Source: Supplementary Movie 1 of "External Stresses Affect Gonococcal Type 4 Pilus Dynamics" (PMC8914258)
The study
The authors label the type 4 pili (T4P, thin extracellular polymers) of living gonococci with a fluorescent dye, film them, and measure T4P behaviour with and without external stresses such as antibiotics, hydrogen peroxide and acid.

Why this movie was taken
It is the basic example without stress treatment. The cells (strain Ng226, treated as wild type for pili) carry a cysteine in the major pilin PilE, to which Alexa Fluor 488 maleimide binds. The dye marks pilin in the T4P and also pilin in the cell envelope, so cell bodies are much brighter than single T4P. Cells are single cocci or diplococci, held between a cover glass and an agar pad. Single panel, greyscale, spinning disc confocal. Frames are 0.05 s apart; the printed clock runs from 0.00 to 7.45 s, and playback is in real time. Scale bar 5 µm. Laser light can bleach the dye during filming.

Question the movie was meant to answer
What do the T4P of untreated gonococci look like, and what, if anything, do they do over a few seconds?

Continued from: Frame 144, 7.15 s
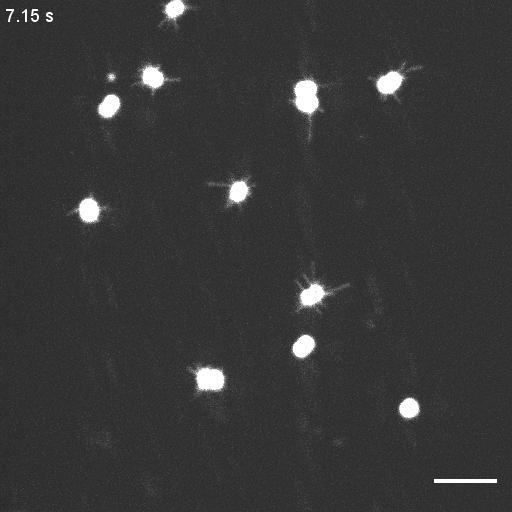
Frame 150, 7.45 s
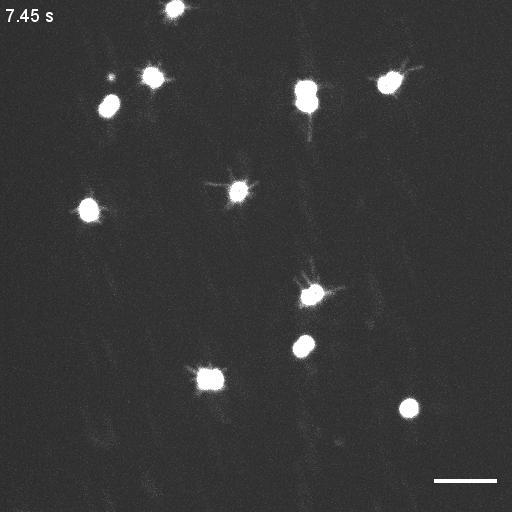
The gonococci end the movie still cycling their pili, and the partner coccus turns back toward assembly: its left pilus lengthens by about 0.2 µm, a pilus on the other flank gains roughly 0.3 µm, and one emerges above. Its recent retraction was therefore a passing local phase.

The coccus above the lower bare diplococcus keeps drawing in its side pilus, by about 0.4 µm, while an upper one grows by a similar length. The coccus beyond the diplococcus holds its long pilus, extends the short fibre beside it by about 0.2 µm and shortens its lower-right one. Growth, pause and retraction thus coexist on one cell, probably depending on whether PilF, PilT or neither acts at each base. The leftmost coccus still shortens its left pilus, and the diplococcus's lower fibre holds again.

In 7.45 s without stress, most cells thus keep growing pili at about 0.7–1 µm/s and retracting them at about 1.4–1.8 µm/s without visibly moving a body. Retraction has won overall: only about half of the starting pilus cover or less remains visible. The bare cells never show a clear pilus; whether they lack active machines remains open.

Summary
Gonococci build pili from PilE held in the inner membrane. In other work, PilF drives assembly and PilT drives disassembly, and both act at the pilus base. At 0.00 s, most cells carry several pili, and what looks like a link between the diplococcus and its partner coccus is probably two pili whose ends nearly meet; a clear gap opens between them by 0.10–0.35 s. The diplococcus then draws in about 5 µm of fibre at roughly 1.4–2 µm/s, the fibre sliding round a bend that stays in place, until it is lost in the envelope glow near 2.9 s.

Meanwhile, pili on other cells extend, pause and retract, often in opposite directions on one cell. Some turn at once: two side pili of one coccus reverse near 1.05 and 2.05 s, each within about 0.1 s. Others hold for a second or more: two faint pili of another coccus wait until about 2.6 s before retracting. One coccus is reduced to stubs at 4.6 s and extends pili again by 5.45 s. A pilus reaches twice toward a bare cell, near 3.8 and 5.3 s, and is gone by 6.25 s without contact or movement of either body. Cycling continues to 7.45 s, with fewer pili showing. Motors probably exchange at individual bases, but the movie does not show them.

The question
The movie answers clearly that pili of untreated gonococci are thin, flexible fibres, mostly 1–2 µm and occasionally about 5 µm long, radiating in many directions and repeatedly growing, holding and shrinking. Growth runs at about 0.7–1 µm/s and retraction, faster, at about 1.4–1.8 µm/s, within the 1–2 µm/s known for single gonococcal pili (PMC3691265). Retraction of the long pilus shows across 0.00, 1.75 and 2.95 s; growth of the leftmost coccus's two pili shows up to 5.45 s, and their retraction from 6.25 s.

It answers only partly how control works: opposite changes on one cell support local switching, but motors and hidden bases are unseen. Tilting out of focus could mimic some single events. It shows no pulling: bodies shift by no more than about 0.05 µm. Without stressed cells it gives no comparison.

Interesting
First, three cells stay bare throughout although their envelopes label brightly. They may be dead, lack energy or a working assembly machine, or have a phase-variable pilus gene switched off; in leaky dead cells the dye could also bind other thiols, so brightness alone does not prove pilin. Bareness is certain within the focal plane; its cause is not. Viability staining, longer filming and a PilF reporter would help.

Second, pauses vary widely. One long pilus retracts almost continuously for 2.9 s, whereas a pilus on the coccus beyond the diplococcus holds for over 2 s, grows in two steps with a 1 s hold between them, holds again, retracts by about 1 µm near 6 s and stops partway. The steps and holds are sharp, so I am confident they are real; an empty base or a tip stuck to the glass could cause them. Tracking many pili with tagged motors, on adhesive and passivated glass, would separate these.

Third, visible pilus cover falls to about half or less by 7.45 s, most clearly on the leftmost coccus and the diplococcus, although the dye dims by only about a tenth. Bleaching is therefore not the main cause; pili drifting out of focus, chance or light stress could be. Untreated cells in two other movies of the study decline more mildly. I am fairly confident of the fall, not of its cause. Pilus counts at different laser doses would test it.

